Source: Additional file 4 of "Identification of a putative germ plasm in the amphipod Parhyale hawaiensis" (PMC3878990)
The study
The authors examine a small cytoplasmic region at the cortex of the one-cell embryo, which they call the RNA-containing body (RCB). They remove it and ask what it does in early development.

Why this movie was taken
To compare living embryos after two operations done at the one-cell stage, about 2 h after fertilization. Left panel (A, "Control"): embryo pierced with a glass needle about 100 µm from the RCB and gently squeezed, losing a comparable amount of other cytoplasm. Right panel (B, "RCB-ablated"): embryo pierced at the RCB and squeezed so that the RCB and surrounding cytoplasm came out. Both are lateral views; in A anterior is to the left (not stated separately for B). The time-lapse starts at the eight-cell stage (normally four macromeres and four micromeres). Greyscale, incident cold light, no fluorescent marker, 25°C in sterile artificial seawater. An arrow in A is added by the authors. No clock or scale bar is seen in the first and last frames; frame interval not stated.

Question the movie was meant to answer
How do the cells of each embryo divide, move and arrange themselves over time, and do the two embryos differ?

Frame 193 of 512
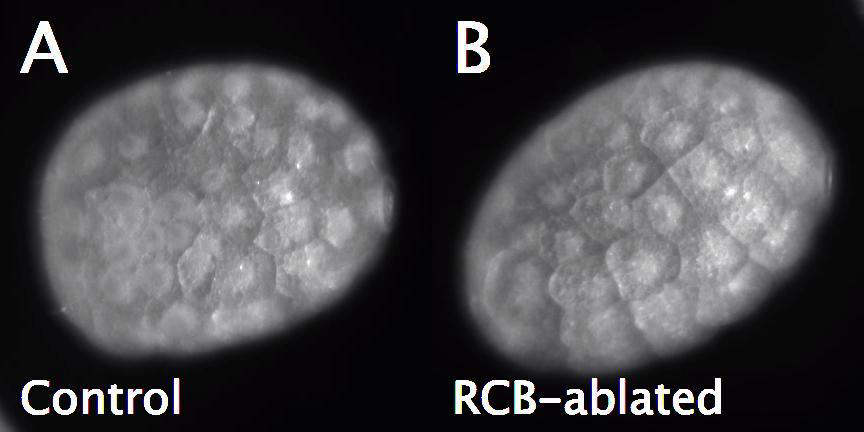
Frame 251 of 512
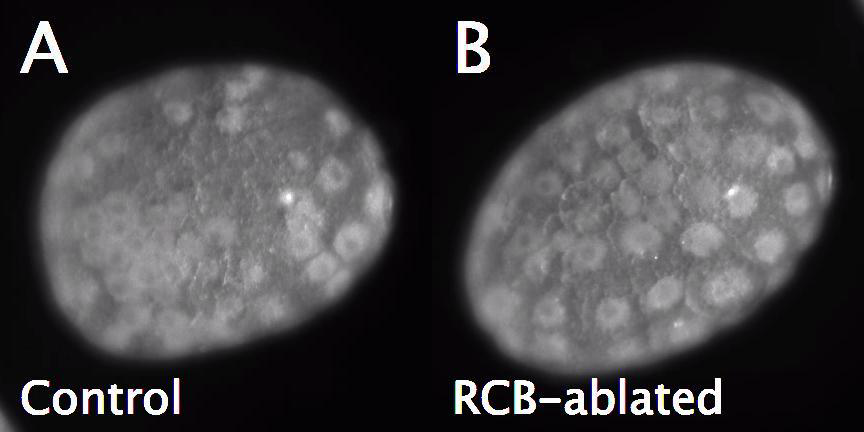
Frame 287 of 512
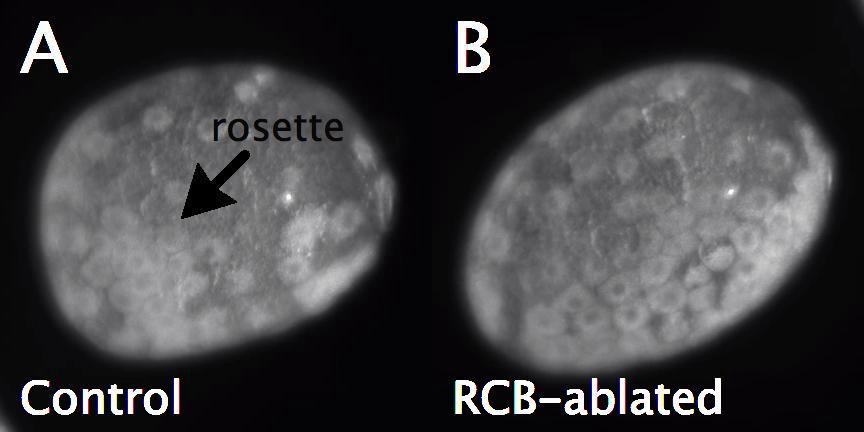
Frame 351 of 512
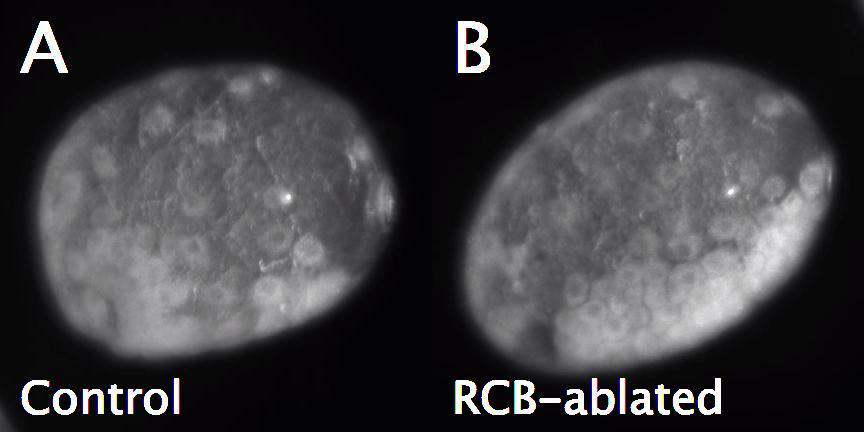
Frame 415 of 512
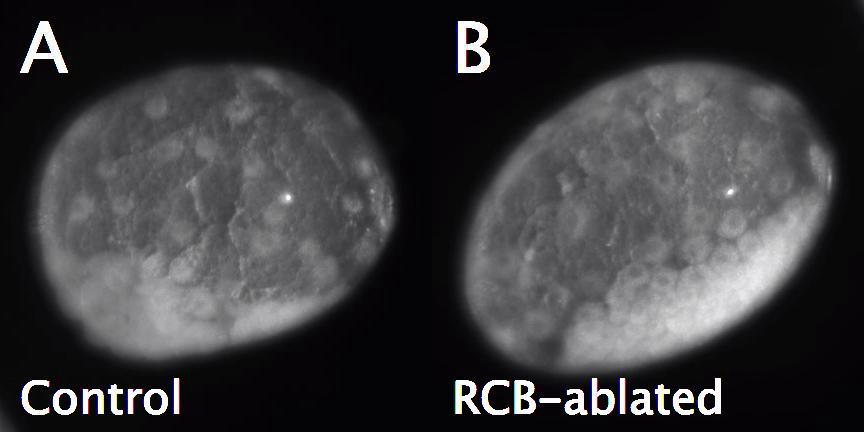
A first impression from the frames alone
A germ-disc-like sheet assembles with no distinct rosette on this face. Seen: the control forms a compact anterior patch, labelled rosette at frames 287-307; the ablated sheet shows no comparable focus at any stage, yet condenses and keeps dividing. Known: the rosette normally marks the start of gastrulation in Parhyale. Inference: aggregation over yolk may be separable from the rosette or gastrulation programme, so the ablated sheet might be mostly ectoderm-like cells that never internalise others. A hidden rosette is the main alternative.

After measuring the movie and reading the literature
Germ disc forms without a visible rosette
In one filmed embryo that lost a small patch of egg cytoplasm, the cells still gathered into a dense sheet over the yolk but showed no tight anterior cluster of the kind that normally precedes gastrulation, which is what the authors themselves reported for 42 such embryos.

In a normal Parhyale embryo, a tight cluster called the rosette gathers before gastrulation and its cells are the first to move inside. The first reader noticed that the embryo lacking its RNA-containing body (RCB) shows no such cluster, yet still builds a dense sheet over the yolk.

What could not be tested comes first. The movie shows one ablated and one control embryo, each from one side. No other movie reaches this stage. There are no sections, lineage tracers or germ-layer markers, so cause and cell type are out of reach.

Within those limits the observation holds. In the control, small closely packed cells gather on the anterior half from about frames 175-193 and stay as the labelled patch. In the ablated embryo, spread-out cells shift to the lower edge and condense into a long bright band. Following image motion in the same 16 overlapping windows, the strongest convergence is compact and at the rosette in 5 control windows, and compact in none of the ablated windows. The final sheet is centred at 0.47 of the long axis in the ablated embryo and at 0.715, towards anterior, in the control.

Some measurements were unhelpful or went against this. Convergence strength does not separate the embryos: the ablated band scores higher than the control rosette, and half of the control windows peak on a cluster at the right edge. The automated cell count failed, so continued division is seen only by eye. Early division bursts coincide, but the ablated embryo has an extra burst near frame 192 and clears its surface later, so stages are not exactly matched. No rosette appears later.

The paper settles most of this. It reports no rosette in 42 ablated embryos, rosettes in 10 controls, gastrulation failure in all of more than 50, and a germ disc that stays central. Figure 5 shows these same two embryos, so it is not an independent repeat. The authors also draw the main inference: disc formation means some movements continue, while Mav cells do not form a rosette or ingress. Because embryos without g still make a rosette, they argue that the RCB also acts on somatic fates.

Only the reader's idea of a mostly ectoderm-like sheet with nothing beneath goes further. Gastrulation failure makes it possible, the authors doubt a general loss of germ-layer fates, and nothing here tests it. The finding is real, but it is this movie's published result.

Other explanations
1. Rosette hidden on another face. For: one view, and panel B's axis is not stated. Against: n = 42 in the text and a central disc. The movie alone cannot exclude it. About 7%.
2. Delay only. For: yolk clearing is later and a burst at frame 192 is unmatched in the control. Against: early peaks coincide, and no compact focus is seen later, by eye to frame 511 or by flow in windows to 370. About 3%.
3. General injury or cytoplasm loss. For: invasive operation. Against: controls pierced about 100 µm away form a rosette, n = 10. About 5%.
Sub-questions within the main explanation, both untested: (a) the sheet is mostly ectoderm-like and nothing internalises. For: reported gastrulation failure. Against: the authors think loss of all germ-layer fates is unlikely because micromere descendants still migrate ventrally. (b) Altered g descendants physically interfere with the rosette, raised by the authors.

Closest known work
Nearest: PMC3878990 (source; opened): same embryos, same observation, and the same inference that disc formation continues without a rosette. It does not say the disc is mainly ectoderm; only that untested composition claim is left as new.
Its ref 36 (not opened; as cited): g ablation leaves a Mav/ml/mr rosette and normal gastrulation, unlike RCB removal.
PMC4982120 (spider germ disc; opened): the disc forms by condensation, even with division blocked, and is likened to yolk extrusion in amphipods; different animal, no RCB.
PMC3572164 (Parhyale maternal transcriptome; opened by keyword): no passage on rosette or gastrulation failure was returned.

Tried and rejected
Blob counting for cell number: flat through known cleavages, so dropped. Peak convergence density as a rosette score: rejected, because the ablated band scores higher than the control rosette; only patch shape and place are used. Control flow after about frame 279: not used for the rosette because of the arrow and the right-hand cluster. Sheet area at frames 251-281: thresholding picked small bright patches in both panels. Other movies stop too early. Seven literature searches found no second paper on this phenotype.

